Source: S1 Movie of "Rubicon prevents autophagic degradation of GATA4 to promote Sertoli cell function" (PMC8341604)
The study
The authors compare wild-type mice with mice lacking Rubicon, a protein known to restrain autophagy, and ask what Rubicon does in the testis, in sperm production and in male fertility.

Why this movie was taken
It is the wild-type half of a pair; the other movie shows sperm from Rubicon knockout males. Sperm were collected from the cauda epididymis (methods give 18-month-old males for the motility assay), suspended in TYH medium and filmed after 120 min of incubation. Motility was measured with a CEROS II computer-assisted sperm analysis system, giving average path, curvilinear and straight-line velocities at 10 and 120 min. Single panel, greyscale, sperm bright on a dark background; no fluorescent marker is mentioned. 87 frames, 768 by 576 pixels. Frame interval, total duration and scale are not stated, and no clock or scale bar is visible in the frames shown.

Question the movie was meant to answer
How do sperm from wild-type males move after 120 min in medium, as a reference for comparison with the knockout?

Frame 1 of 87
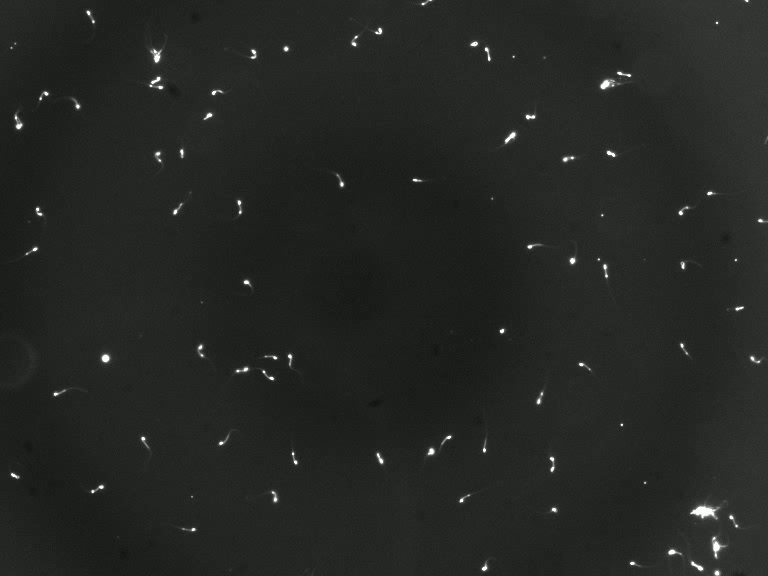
These are mature sperm released from the cauda epididymis of a wild-type mouse. Each has a compact head, a midpiece wrapped in mitochondria, and a long, thin principal piece. Axonemal dyneins slide microtubules to bend the flagellum, using ATP from glycolysis along the principal piece and from midpiece respiration. Bicarbonate, calcium and albumin in TYH normally drive capacitation through cAMP/PKA signalling. By 120 min in such media, some mouse sperm usually hyperactivate, with CatSper calcium entry producing deep, asymmetric bends. The test is how well these cells still swim after two hours, as the reference for sperm formed without Rubicon.

Several dozen sperm lie mostly singly and point in all directions, so no shared heading is evident. Heads and midpieces scatter light strongly, while the thinner tails fade out. Many flagella are curved or hooked and others nearly straight, as expected of cells caught at different beat phases, though a dead sperm can also be bent. Many cells have a second bright spot behind the head, possibly a retained cytoplasmic droplet at the end of the midpiece, or a sharp bend seen edge-on. A few clusters with radiating tails suggest limited agglutination. One frame cannot show which sperm are motile or hyperactivated.

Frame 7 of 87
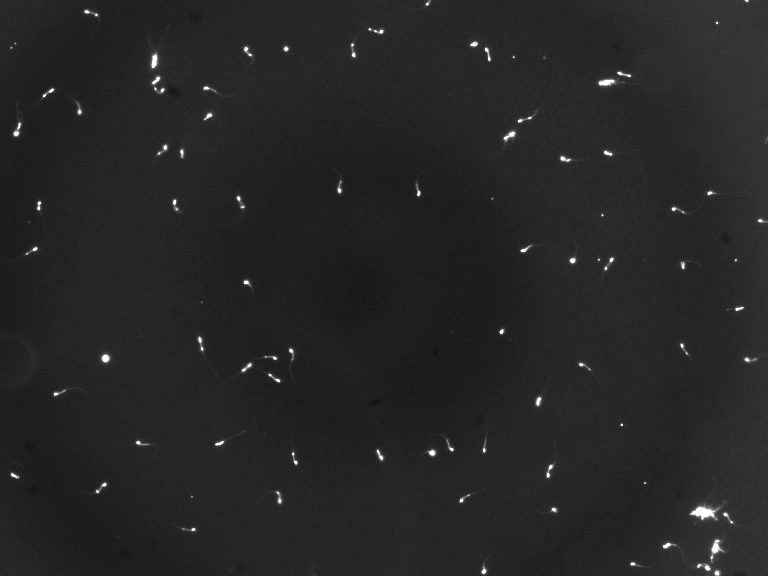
Many of these sperm are motile: their axonemes drive repeated bending that swings the head, but over these few frames most gain less than a body length. One sperm on the left folds from nearly straight into a tight hook, reopens and bends again, ending with its head and midpiece reoriented. Another, near the centre, pivots through about a right angle. Dynein activity must be switching between sides of the axoneme to reverse the bends, so ATP supply still supports beating at 120 min.

Deep bends with little progress fit hyperactivation, but heads held to the glass or an interval too short for travel could look similar. Other sperm keep the same curved or straight shape and position, so they are probably immotile or very weak.

Several sperm keep the second bright spot as they straighten, which favours a real structure such as a cytoplasmic droplet over a bend seen edge-on.

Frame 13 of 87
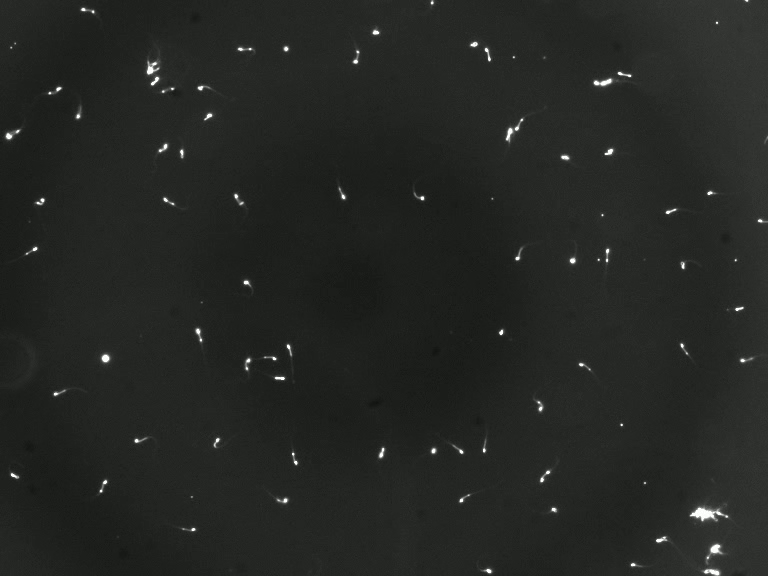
The motile sperm are completing beat cycles and moving forward a little, each at its own rhythm. The sperm left of centre starts folded, is nearly straight for two frames, bends again for two and ends straight, roughly four frames per cycle, though the missing frame interval prevents conversion to a frequency. A sperm higher up swings its head and midpiece from steep to nearly level and partly back while gaining only a fraction of its length. Such wide yawing would raise curvilinear velocity more than straight-line velocity. It fits hyperactivation without proving it: in other work mouse sperm made similarly little net progress per unit of path before and after hyperactivation (PMC4354980). The small advance makes firm attachment of these heads to the glass less likely.

The cluster near the upper left spreads its tails and shifts slowly with its joined heads in front, so its sperm are beating while stuck together and are probably pushing the group along. Many other sperm still hold the same curve and position, which strengthens the case that they are immotile.

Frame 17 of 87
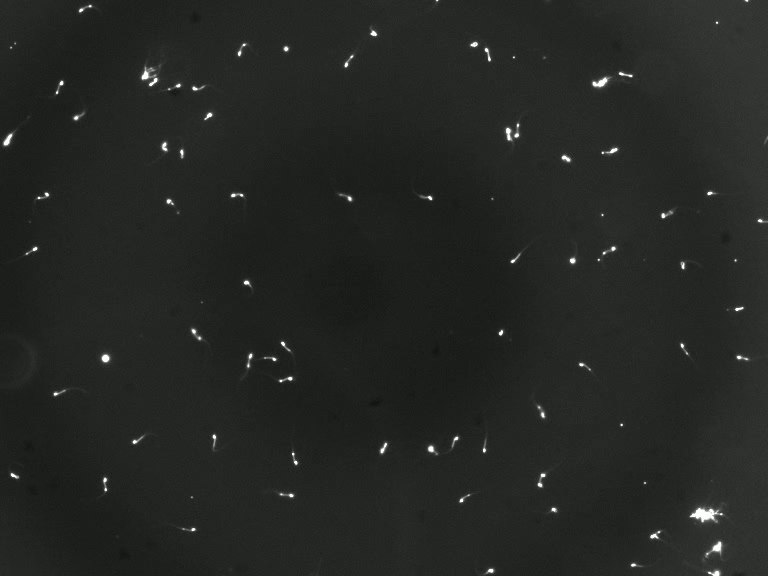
The motile sperm keep cycling between tight folding and straightening, and the shape changes centre on the midpiece, where asymmetric dynein-driven sliding bends the axoneme most visibly. One sperm left of centre straightens within a frame, then progressively folds into a C. Another, beside the upper-left cluster, stays hooked for three frames before reopening, and a third near the left edge unfolds gradually throughout. Such deep, held bends fit hyperactivation, probably supported by calcium entry, but the movie cannot show calcium.

A neighbour swings from steep to nearly level, back and level again within four frames. Cycle length therefore differs between cells, and quicker beats could be undersampled.

Most of the beating cells advance by only a small part of their length, so much of their motion still goes into yaw. At the lower right, a sperm that had swum up to the large aggregate pushes its head into the edge of it, so swimming cells can add to such a clump. Some sperm, both straight and curved, remain unchanged, as expected if they are immotile.

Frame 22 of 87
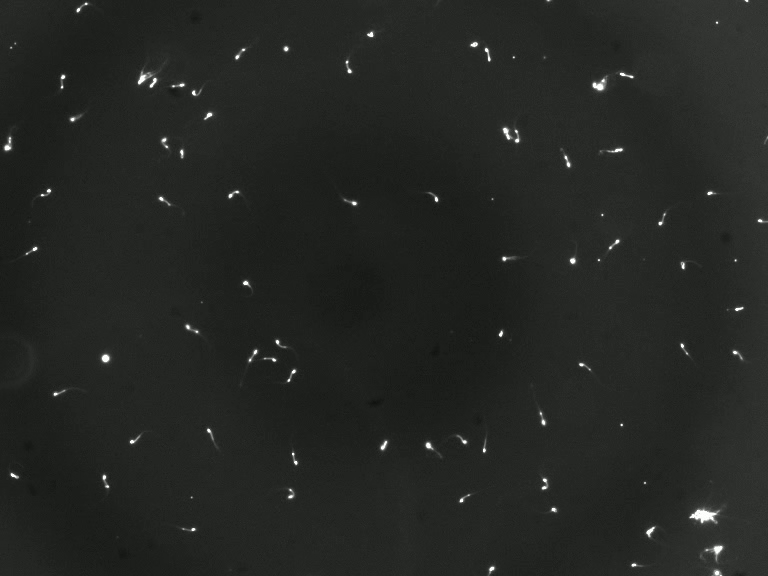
The motile sperm sustain repeated beating, and several now go through a full fold-and-open cycle. The sperm left of centre starts folded, stays nearly straight for two frames, arches again for two and reopens, about four frames per cycle. Its upper neighbour opens from a C and bends back over about five. Repetition in the same cells makes passive drift an unlikely cause and suggests that ATP supply and dynein switching remain sustained, though faster beats could still be missed.

Other cells are at different phases: one on the right side unfolds progressively from a compact shape, while one near the bottom closes from straight into a hook. This lack of synchrony fits each axoneme running its own oscillator. Heads still advance only a small part of a sperm length, so yaw continues to outweigh progress. Hyperactivation remains plausible but unproven.

Several straight or curved sperm again hold their shape and position, as expected if immotile.

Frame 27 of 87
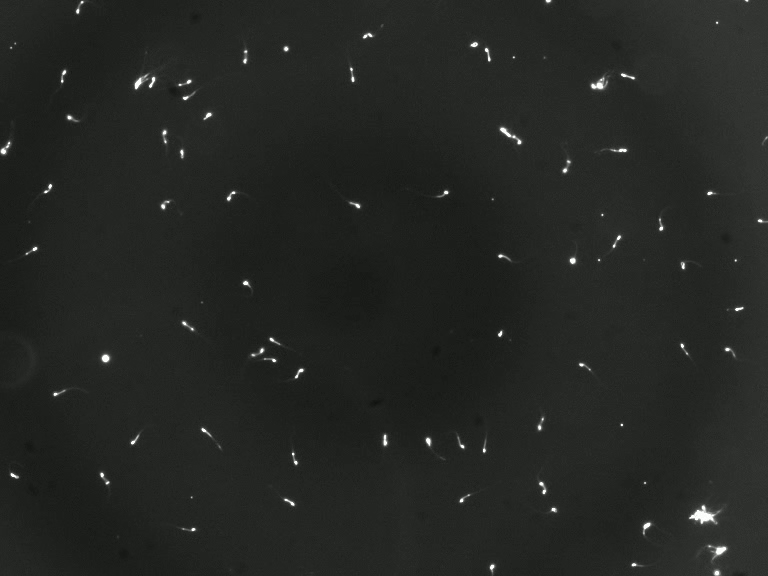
The motile sperm keep beating, and their bends now translate into modest head-first travel. Several cells, including some in the loose group below the centre, lead with the head and gain roughly a tenth to a quarter of their visible length, so thrust is real but much effort still goes into yaw.

The sperm left of centre folds, straightens for two frames and folds again, about three frames per fold. Its upper neighbour holds a C-shaped bend for most of the interval before opening. A cell nearer the left edge alternates between straight and curved in nearly every frame, so its beat may be at or beyond the sampling limit, and the apparent held bend could also be aliased.

A sperm right of centre swings its head from pointing down to slightly up as its curvature reverses, which suggests dynein activity is switching sides. The folded upper-right figure opens into a rod because it is more than one cell: a sperm that swam up to a bright, compact neighbour earlier now lies beside it and then end to end with it. Whether they adhere or only touch is not clear. Unchanged sperm elsewhere remain probably immotile.

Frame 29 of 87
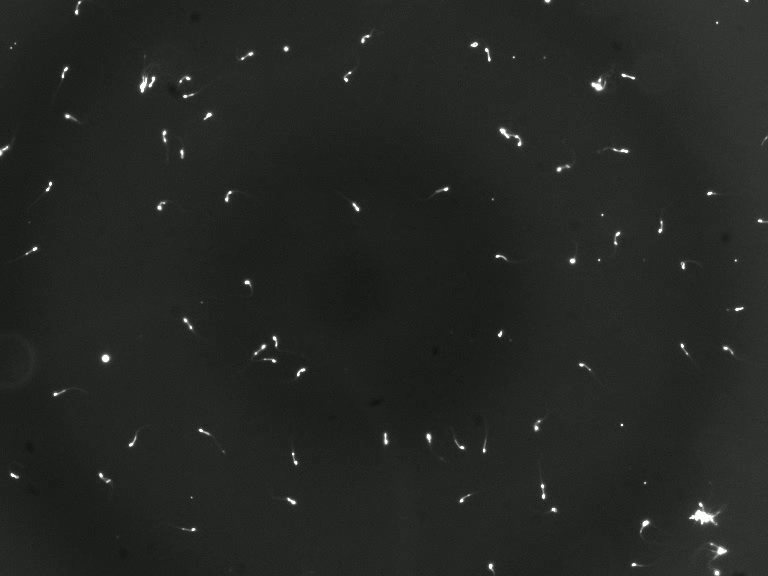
The motile sperm keep beating, and several axonemes complete a bend and recovery in this short stretch. The sperm left of centre is folded, nearly straight, then folded again, with its head slightly further forward; its right-hand neighbour stays bent while its tilt changes. The step between frames 27 and 28 changes the field more than the steps around it, so a frame is probably missing there. This quick re-folding is therefore compatible with the three- to four-frame cycle the same cell showed before, although faster beats in other cells could still be missed.

Other sperm change more slowly. One near the top and another on the right swing progressively from upright toward level over both frames, while a sperm near the bottom opens from a bend as its neighbour above hooks. This is consistent with dynein-driven bending cycling independently in each cell, with much of the thrust still turning the head.

The two upper-right cells bend apart at their junction while staying together, so at least one of them is actively beating. Several straight and curved sperm stay unchanged, probably immotile.

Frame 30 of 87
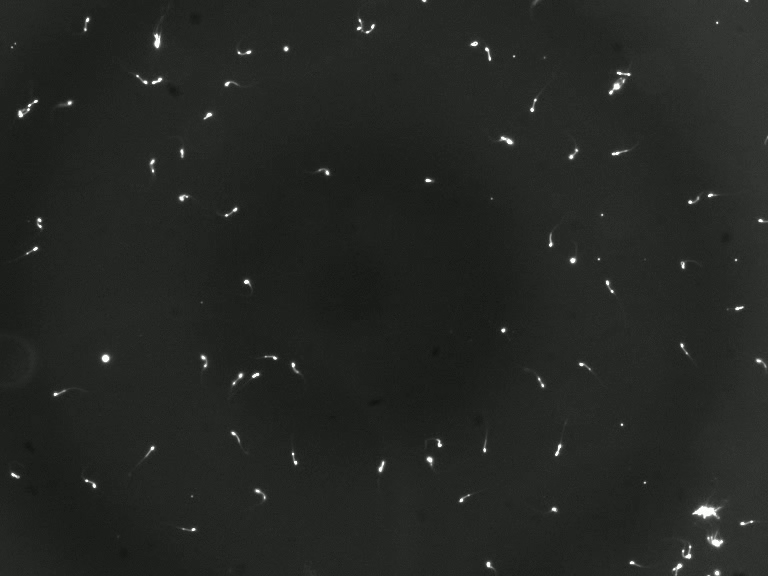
The motile sperm are all in new places after a single step while the immotile ones have stayed put, but this is not a burst of swimming. The shift runs backward: most motile cells now lie behind their positions in frame 1, along the line they swam head-first afterwards. A beating flagellum pushes a sperm head-first, and dozens of independent cells would not all reverse within one frame. The record has most likely restarted from a moment a little before frame 1. Several straight or curved sperm and the round body keep their positions, so stage movement or bulk flow is unlikely.

The step therefore says nothing about speed or long-distance travel. It does show, by comparison with the preceding frames, that the motile cells were not firmly held to the glass: between this position and frame 29 many moved by one to three visible head-and-midpiece lengths.

The upper-left cluster has not broken up; it is back above its earlier site, with its tails trailing along the path it later took. The two upper-right cells that ended together are apart again, as they were before they met. The large lower-right aggregate remains, probably anchored by agglutinated or dead sperm.

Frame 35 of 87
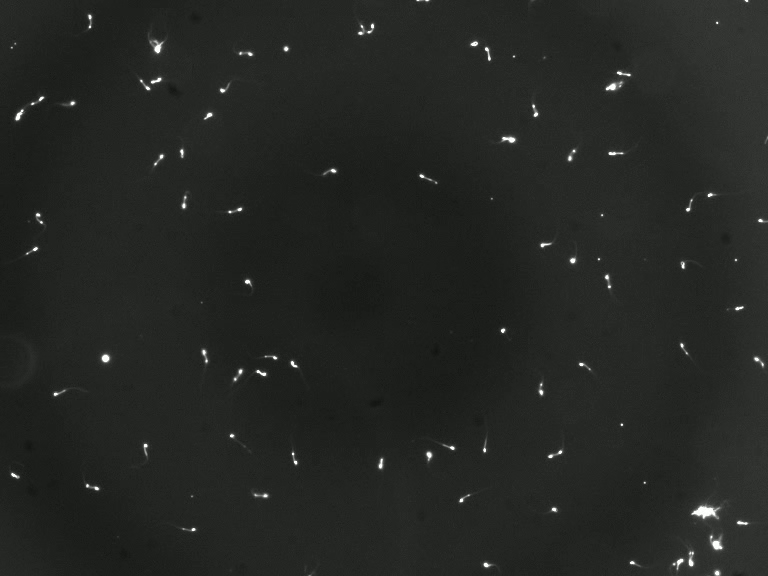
The motile sperm are again beating with only small steps forward, and these steps carry them back toward the places they held in frame 1. This fits a record that restarted at an earlier moment rather than a burst of swimming at frame 30. Two cells in the upper half, left of and near the centre, move head-first by less than half their visible head-and-midpiece length, so the beat does give thrust.

Much of the bending still turns the cell. One sperm left of centre opens from a fold, then swings its midpiece toward level and partly back. Its lower neighbour opens from a tight hook, then pivots through about a right angle over two frames. Asymmetric dynein-driven sliding probably produces these turns, which fit hyperactivation, but contact with the glass could contribute. Below the tailed cluster, a sperm swims along its neighbour until the two touch.

A compact cell near the upper centre extends into a rod with a bright spot at each end, which again favours a real structure behind the midpiece. The upper-left cluster splays its tails, so at least some attached sperm are beating. Many scattered cells keep their shape and place, probably immotile.

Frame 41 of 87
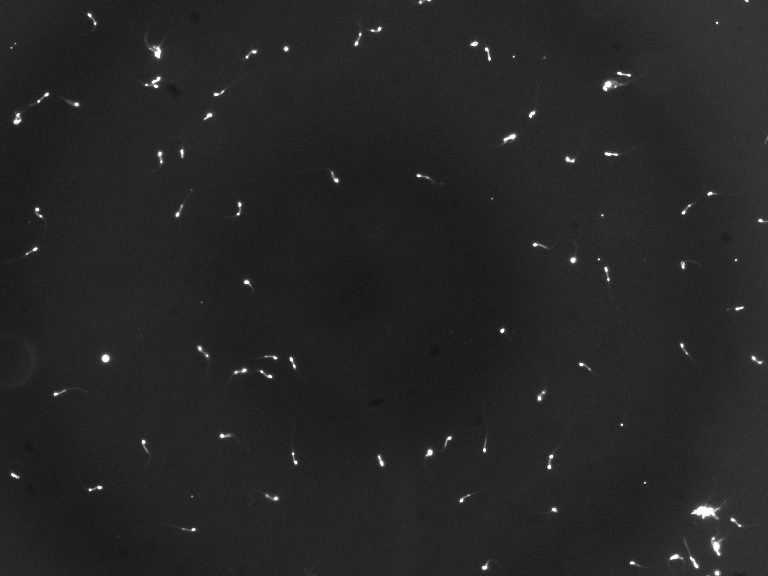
Some of these motile sperm now turn steadily in one direction instead of just rocking. A sperm above the centre, left of the midline, rotates its head and midpiece from level to steeply downward over these frames, and one further left swings from level to nearly upright with a partial return. A net turn means the beat is biased, as when dynein-driven sliding bends the axoneme more to one side. Hyperactivated sperm do this, but contact with the glass can also curve a path. A steady pivot is harder to explain by undersampling than a repeated bend.

Folding still differs between cells. One in the upper-left group stays folded for three frames, then reopens, while another left of centre curls its tail and straightens, its head slightly further forward. A few others also move head-first by only a fraction of their length, so thrust continues but turning dominates.

Several curved or straight sperm, and the round body, remain unchanged, so flow is not rotating these cells.

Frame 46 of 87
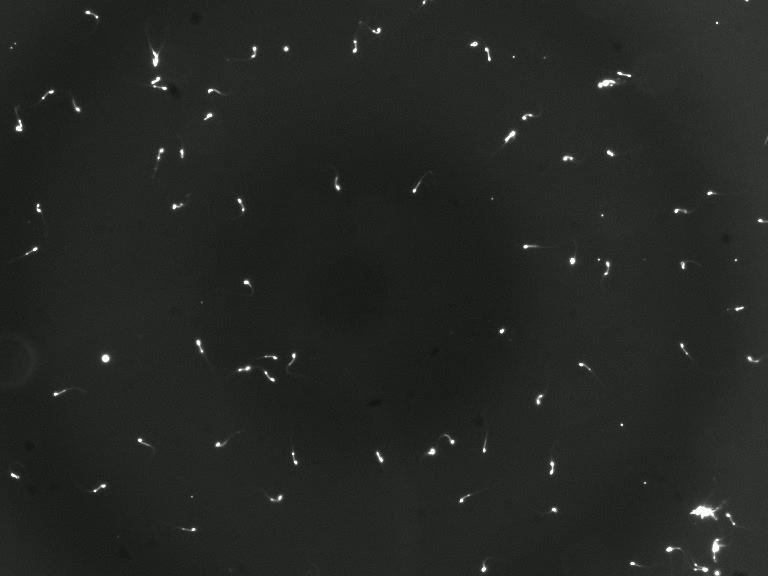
The motile sperm keep alternating between bending and recovery, and the turn I described last time now looks like rocking on top of a slower rotation. The sperm above the centre, left of the midline, tips back toward level, then swings to nearly vertical and stays there for the last few frames, its head slightly advanced. My phrase "steady pivot" was too strong: dynein-driven bends still reverse, with one side probably dominating.

From frame 43 on, every cell, moving or still, has the same place and bend as in frames 1 to 4. Independent axonemes would not return to the same phases together, so the movie is replaying the same moments. Frames 30 to 42 are therefore the lead-in to frame 1, and the jump at frame 30 was the point where the sequence restarted.

The right-hand neighbour rocks similarly before ending steep. Further left, one sperm folds, stays open for two frames and folds again, while a cell above it stays hooked for two frames and then extends fully. These unsynchronised deep bends fit hyperactivation, though undersampling remains possible. A sperm right of centre straightens and moves head-first by a fraction of its visible length. The upper-left cluster draws its splayed tails together, evidence that attached sperm beat. Several curved and straight sperm remain unchanged, probably immotile.

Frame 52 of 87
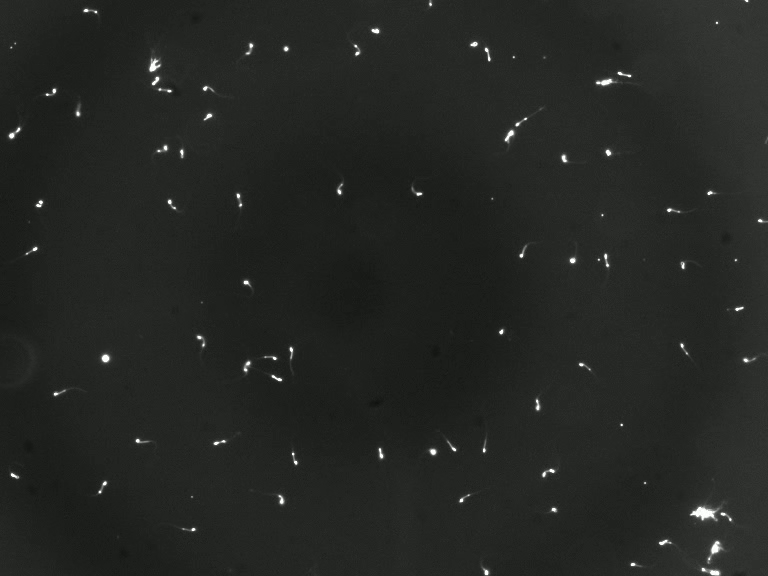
The sperm here repeat frames 5 to 10, with every cell in the same place and phase, so this is a second look at the same beats and not evidence that they last longer. It shows slow reorientation beneath the beat. A sperm right of centre holds level, then bends and swings its head down until the cell is steep; another in the upper-left group goes from steep to nearly level within about three frames and stays there, its head slightly ahead. Such one-way turns fit dynein-driven bends biased to one side, though contact with the glass could add to them. The sperm just below that second cell is faster: it folds, opens, folds and ends with its midpiece trailing on a different side, so frame-to-frame phases are still probably undersampled.

Thrust also brings cells together. A sperm at the upper right moves head-first a short way toward the bright, compact figure beside it and ends in line with it, possibly touching; adhesion cannot be judged from this contact alone. The upper-left cluster stays drawn together until its tails splay again in the last frame or two, so its attached sperm are active.

Several straight and curved sperm again stay unchanged, but in replayed frames that adds nothing to the case that they are immotile.

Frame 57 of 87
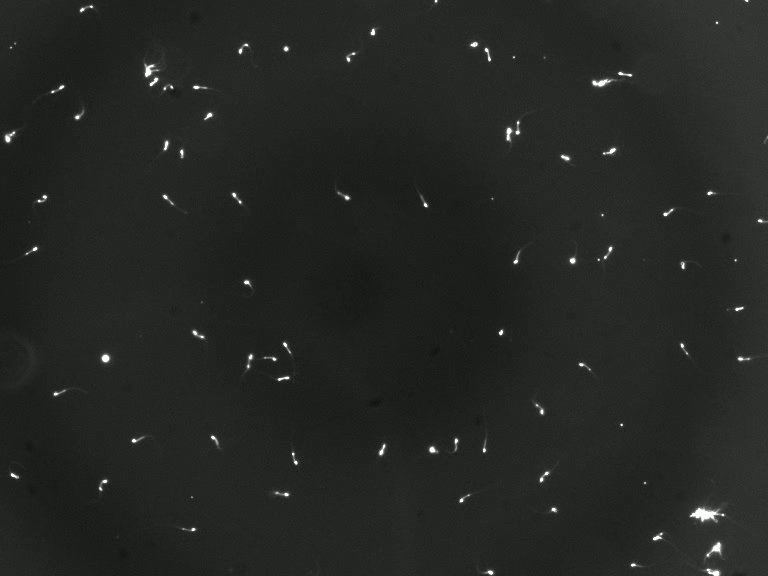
The sperm repeat frames 11 to 15, with one moment, frame 56, that was skipped before. In several cells the beat gives either short forward progress or a lasting turn. The cell left of centre straightens, bends slightly and straightens again with its head a little further forward, and the right-hand of the two sperm above the centre opens from a C and advances by over half its visible head-and-midpiece length. Lower on the left, another opens from a hook to upright, then tilts over four frames until nearly level. That one-way turn again suggests dynein-driven bends biased to one side, though glass contact could contribute.

Neighbours behave differently: the sperm beside the upper-left cluster stays extended, then folds into a tight arch it holds for two frames, consistent with independent axonemal oscillators.

In the upper-right group above the centre, the sperm that swam in folds and ends upright beside its bright neighbour. It is therefore beating, but lasting adhesion remains unproven. Several straight and curved sperm keep their shape, as they must in a replay, so this is no new test of whether they are immotile.

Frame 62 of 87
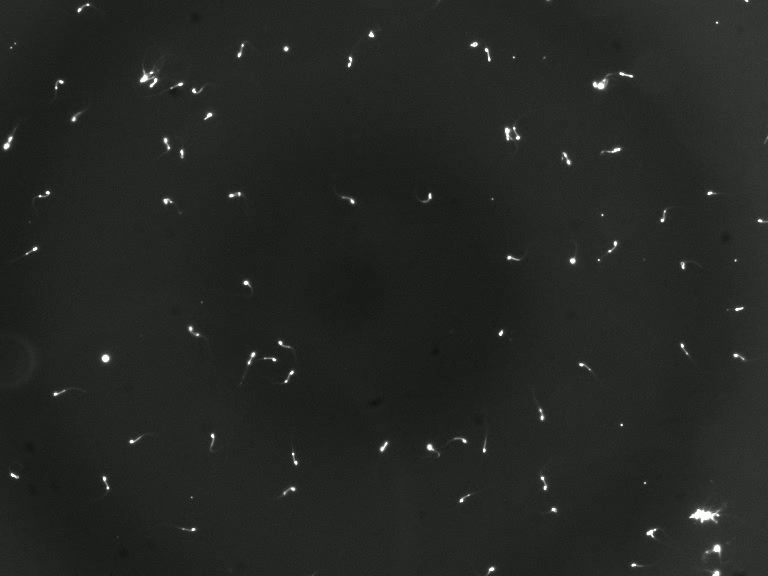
The sperm repeat frames 16 to 20, so their cycling here shows how each cell beats but not how long dynein switching and ATP supply hold up. The sperm left of centre is straight for two frames, folds, is straight for two more and folds again; its right-hand neighbour arches, opens and arches within about four. Above them, another closes into a tight C for about three frames, then extends with its midpiece tilted the other way. Beside the upper-left cluster, one sperm goes from straight to hooked and stays hooked for four frames with little advance. These deep bends with little progress fit hyperactivation, though aliasing could mimic a held bend.

Right of centre, a sperm turns from steep to level and stays there, again suggesting a bias to one side.

The contacts in the upper right persist through this stretch, although adhesion is still unproven. Many sperm remain unchanged, probably immotile, but this is the same observation as before.

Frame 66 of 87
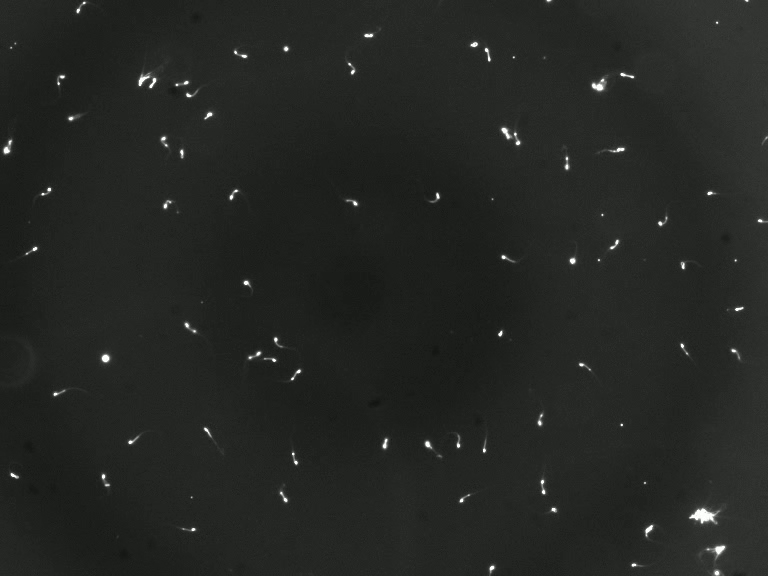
The sperm repeat frames 21 to 24. Some make steady head-first progress while others yaw. A sperm to the left, above the loose group, keeps a shallow curve and moves forward in small steps. A lower-left cell opens from a hook and stays nearly straight while its head moves forward. Two swimming styles may therefore coexist, as expected if capacitation is not uniform, though rapid beats could still be missed.

The familiar sperm left of centre folds, is straight for only one frame, then folds again, while its right-hand neighbour bends, opens and re-bends. In the loose group, another turns from steep to nearly level over four frames, again suggesting dynein-driven bends biased to one side.

The close pair in the upper right changes from roughly parallel to angled but stays together, which favours contact or weak adhesion without proving it. Several straight and curved sperm remain unchanged, probably immotile, though the replay is no independent test of that.

